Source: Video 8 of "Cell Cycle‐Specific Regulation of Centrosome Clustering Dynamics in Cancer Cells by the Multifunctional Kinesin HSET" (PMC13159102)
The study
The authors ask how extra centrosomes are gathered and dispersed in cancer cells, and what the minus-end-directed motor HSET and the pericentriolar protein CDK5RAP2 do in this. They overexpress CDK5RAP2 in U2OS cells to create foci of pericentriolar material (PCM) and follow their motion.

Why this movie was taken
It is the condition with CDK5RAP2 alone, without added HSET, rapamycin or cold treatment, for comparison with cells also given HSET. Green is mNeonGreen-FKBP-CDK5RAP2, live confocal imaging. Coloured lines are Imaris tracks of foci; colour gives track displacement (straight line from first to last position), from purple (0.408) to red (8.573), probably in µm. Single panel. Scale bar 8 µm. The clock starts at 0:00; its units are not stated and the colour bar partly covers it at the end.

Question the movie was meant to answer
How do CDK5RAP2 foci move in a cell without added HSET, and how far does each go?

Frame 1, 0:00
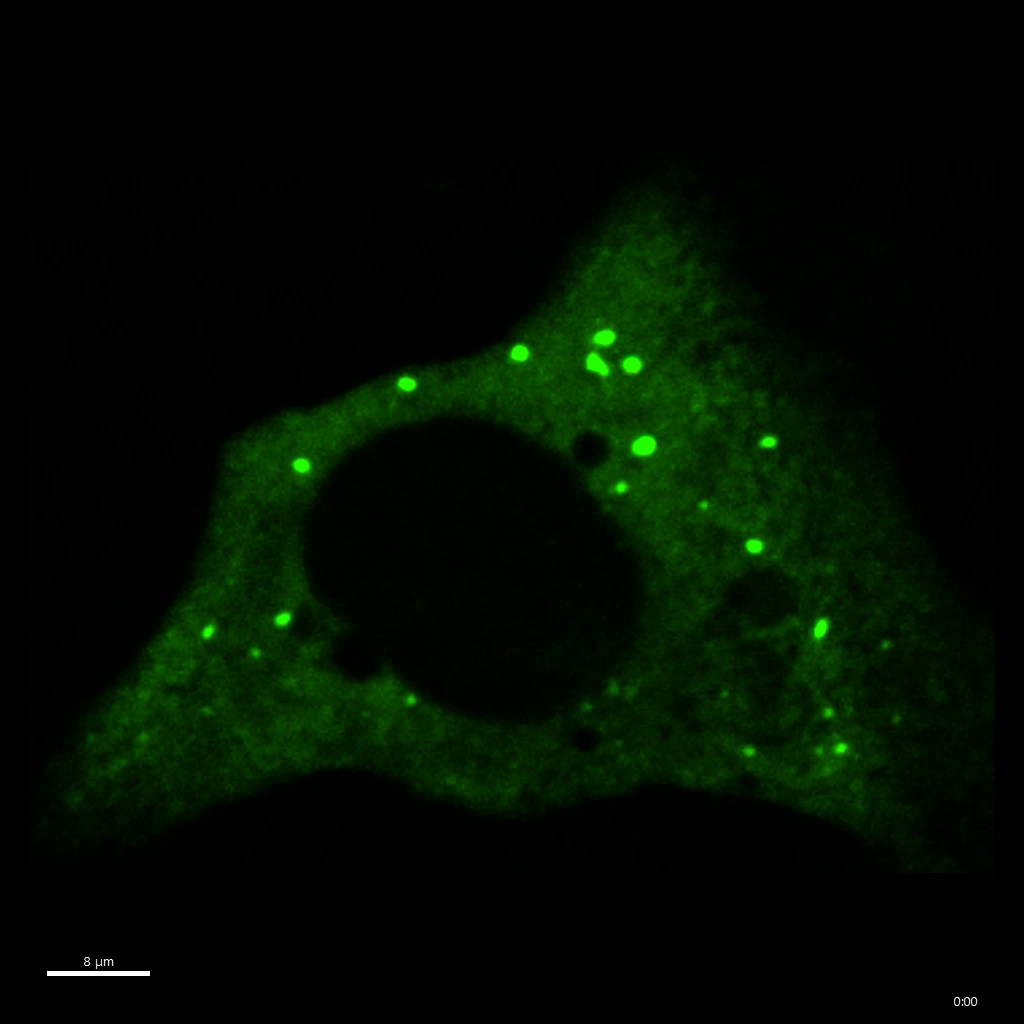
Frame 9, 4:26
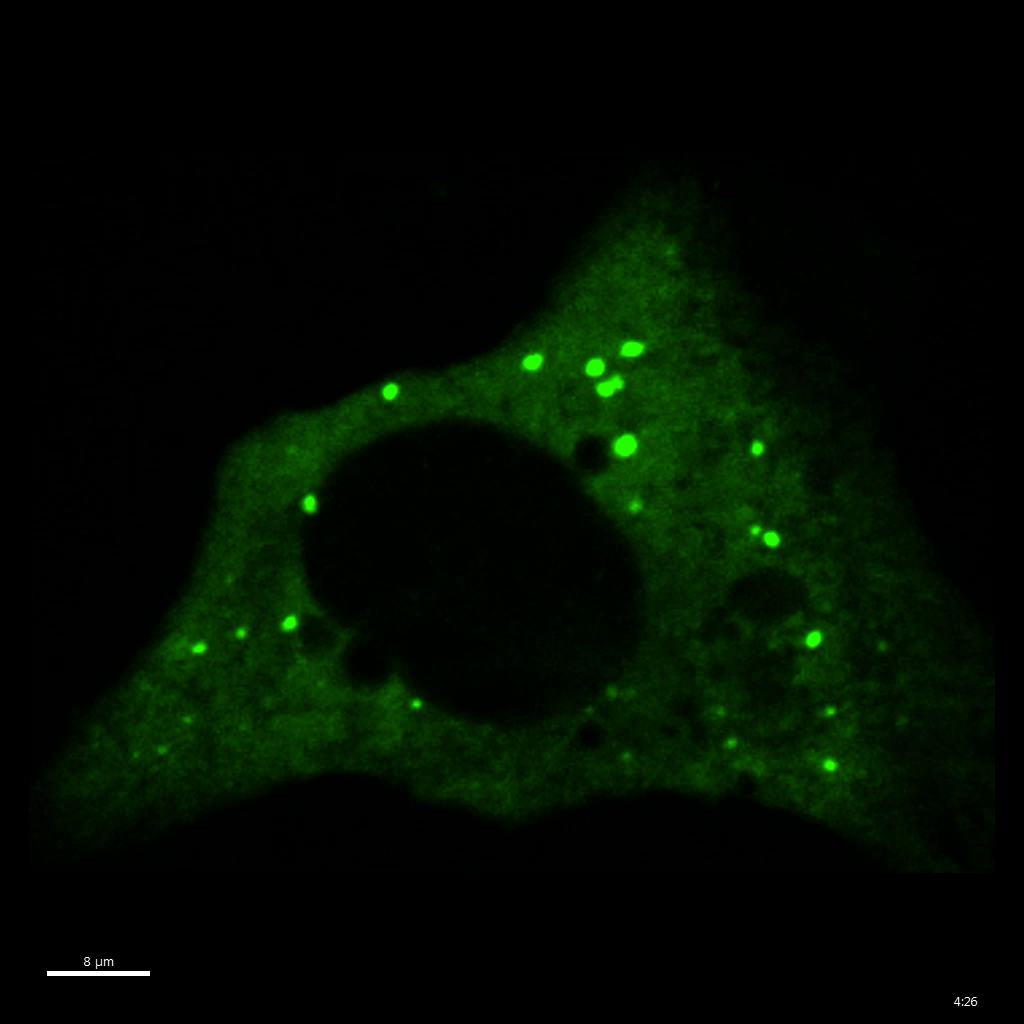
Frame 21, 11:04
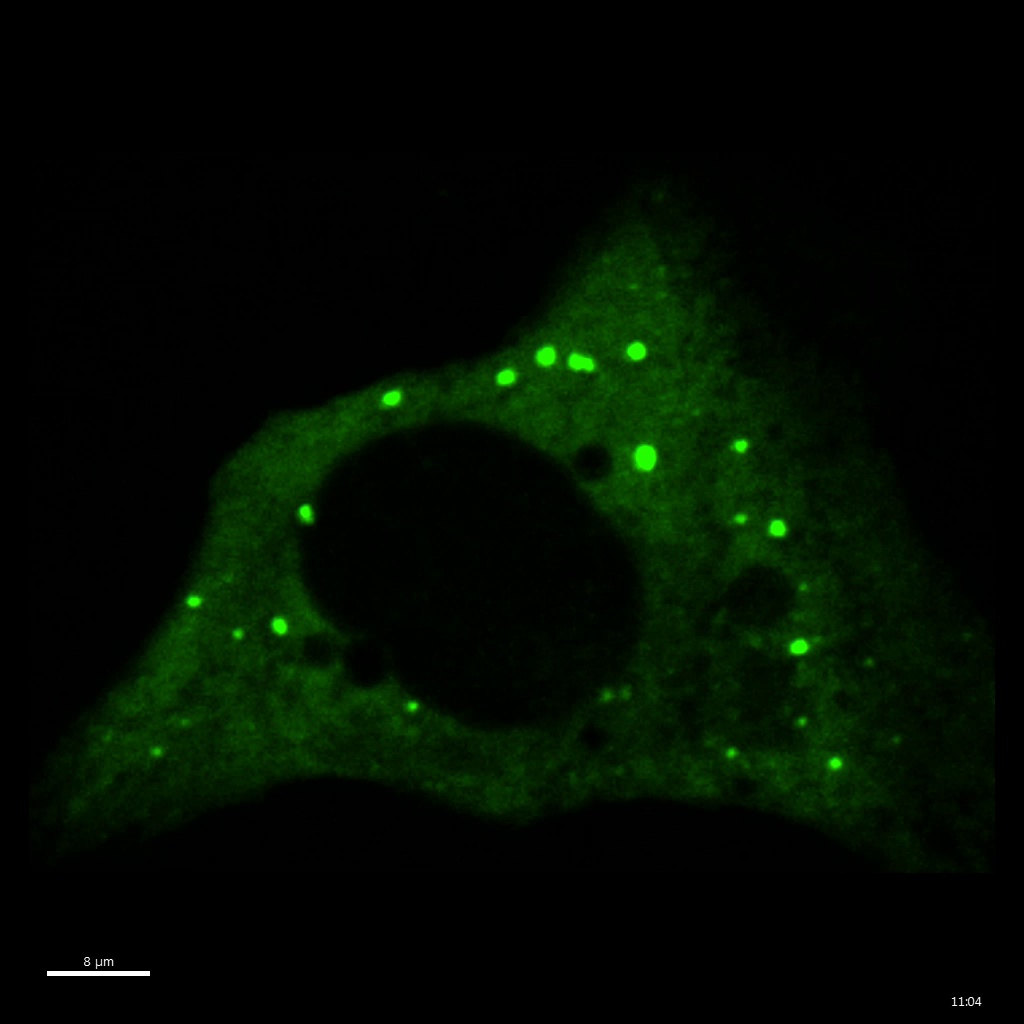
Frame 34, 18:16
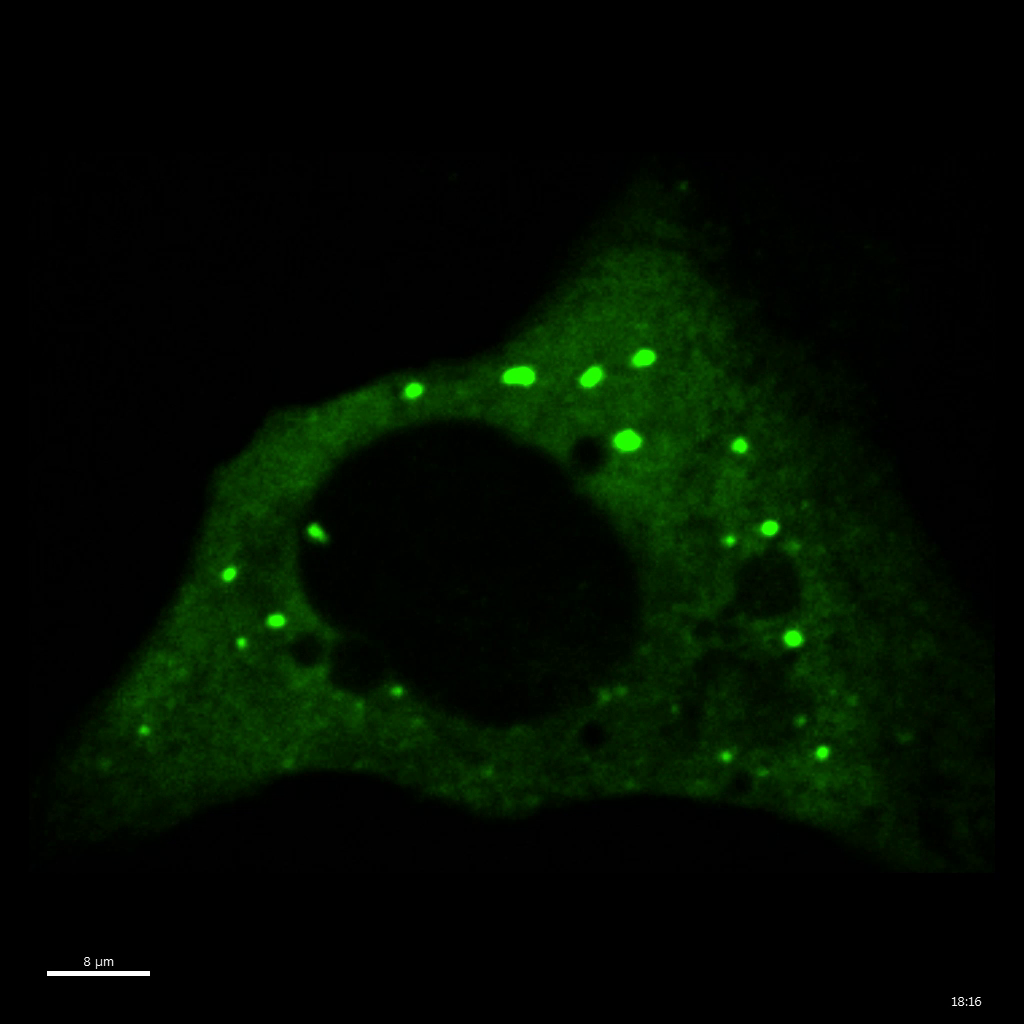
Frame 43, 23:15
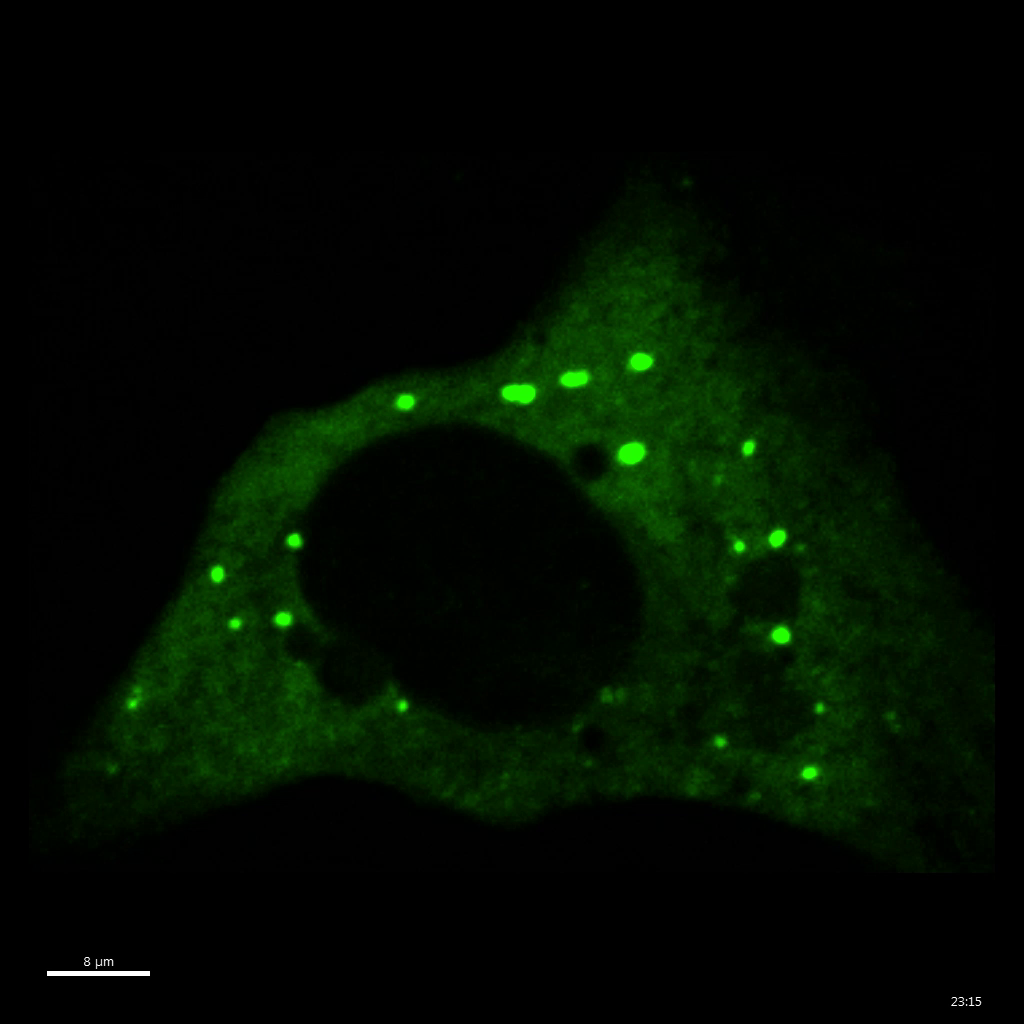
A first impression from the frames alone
A faint, closely paired CDK5RAP2 structure stays in place all movie and may be the cell's own centrosome. Frames: two dim dots, roughly 1.1-1.3 µm apart by the scale bar, sit side by side near the nuclear edge. They are visible in nearly every close-up of both passes, with almost the same spacing, brightness and position relative to the nucleus. The bright foci meanwhile wander by micrometres and enlarge. No track is drawn on the dots and the notes did not describe them. Established: a U2OS centrosome is usually a perinuclear pair of centrioles or centrosomes that carries CDK5RAP2 and is held by its own microtubule array. Inference: this pair may be the true centrosome, with the bright mobile bodies being mostly acentriolar condensates. If so, the overexpressed protein loads far more onto ectopic foci than onto centrioles, and the ectopic foci are not captured by the resident centrosome. Two ordinary foci held out of the focal plane remain a serious alternative.

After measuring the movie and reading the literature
Still, dim twin dots: possible centrosome, unproven
In one cell overfilled with a centrosome scaffold protein, two faint dots beside the nucleus stay together and almost still for the whole recording while most brighter blobs wander, so they could be the cell's real centrosome, but no marker in the movie tests this.

No test in this movie can show that the pair is a centrosome: it has no centriole or microtubule marker and no z-stack. The one indirect test, whether foci move radially about the pair, was negative, though not validated on a known aster.

A cell overexpressing CDK5RAP2 fills with bright bodies of pericentriolar material. It should still own an ordinary centrosome. The first reader proposed that two faint dots at the nuclear edge are that centrosome.

The dots are real in this one cell. They were fitted at 55 of 55 true time points, with steady brightness; the second pass is a replay. They are the two most confined of 18 long tracks (0.35-0.39 µm against 0.43-2.59). Over five time points they move 0.37-0.38 µm, while 0 of 12 other equally dim tracks moves less than 0.57. Those comparison tracks are short, and the pair was chosen for its stillness. The dots move together more than either follows the nucleus.

Parts of the observation were wrong. Spacing falls from 1.36 to about 0.98 µm, ending at 0.84. A bright focus at (280,621) is almost as still, and one bright track moved less than the pair at the same lag. A third dot is near the pair at times.

Stillness, place and spacing suit a centrosome: in U2OS cells centrioles split and rejoin in interphase, with 1.6 µm the usual cut-off. They also suit two small foci tethered at the nucleus. Being out of focus is less likely, as the width is ordinary.

Hints come from other cells with HSET added. In Fig 5B a bright gamma-tubulin dot and, in another cell, a centrin dot have little CDK5RAP2; debris is possible. In Video 7 a small focus is the richest in tubulin and bears an aster at frame 18, but earlier the main aster sits on a body that becomes large. The text instead says puncta contain centrin. No matching pair was found in the 3 other movies opened.

In the parts I read, the paper does not single out the pair; Fig 6A shows the cell at a contrast that hides it. Fig S10A was not seen. The nearest paper opened describes mobile CDK5RAP2 clusters in cells without centrioles; another shows capture of particles by the centrosome.

I give 45% to the resident centrosome and 40% to ordinary tethered foci. That the centrosome loads less than the condensates depends on that identity and on a clipped display: 25%. Centrin and gamma-tubulin staining of the imaged cell would decide.

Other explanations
1. Two small ordinary PCM foci tethered at the nuclear edge (about 40%, including the case that the centrosome is inside a bright focus such as (280,621)). For: foci of all sizes exist, several sit at the nuclear margin, (280,621) is still and bright; a bright track moves only 0.16 µm at lag 5; extra dots come near the pair; the paper states that puncta contain centrin. Against: 0 of 12 equally dim tracks are as still; the two neither merge nor grow. The centrin signal along the network in Fig 5B is weak and diffuse.
2. Edges of bright foci out of the focal plane (about 8%). For: width above the median; slice or projection not stated. Against: width within normal range, steady brightness.
3. Golgi, autofluorescent or other nuclear-edge body (about 7%). Not tested: no second channel.
Noise, compression or splice artefact: excluded by 55 of 55 fits.

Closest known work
Nearest: PMC9307276 (passages opened): GFP-CDK5RAP2 clusters in RPE1 cells without centrioles nucleate microtubules and move by dynein. Same: mobile centriole-free CDK5RAP2 clusters. Differs: no resident centriole.
PMC3714271 (passages opened): GFP-CDK5RAP2 particles move at about 0.5 µm/s and fuse with the centrosome. Same: particles beside a resident centrosome. Differs: capture occurs.
PMC9595518 (passages opened): U2OS centriole pairs split and rejoin in interphase; split means over 1.6 µm. Same: cell line and spacing range. Differs: endogenous linker marker, no overload.
PMC12273628 (passages opened): CDK5RAP2 scaffolds in vitro.
PMC9508486, PMC5918241, PMC8164090: abstracts only.
Left as new, only if the identity holds: one cell in which the resident centrosome is dimmer than the condensates around it.

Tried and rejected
Radiality map: no support for a hub at the pair (not validated on a known aster). Constant spacing: rejected. All bright foci mobile: rejected. Second pass as a repeat: rejected, replay. Pairing as unique: the pair site had two peaks in 53 of 55 time points, but bright sites scored 42, 37 and 31, probably elongated bodies, so pairing alone is not unique. Out-of-focus test by width: ordinary. Stillness in the nuclear frame: same ranking at the top, radii 0.38 and 0.26 µm.

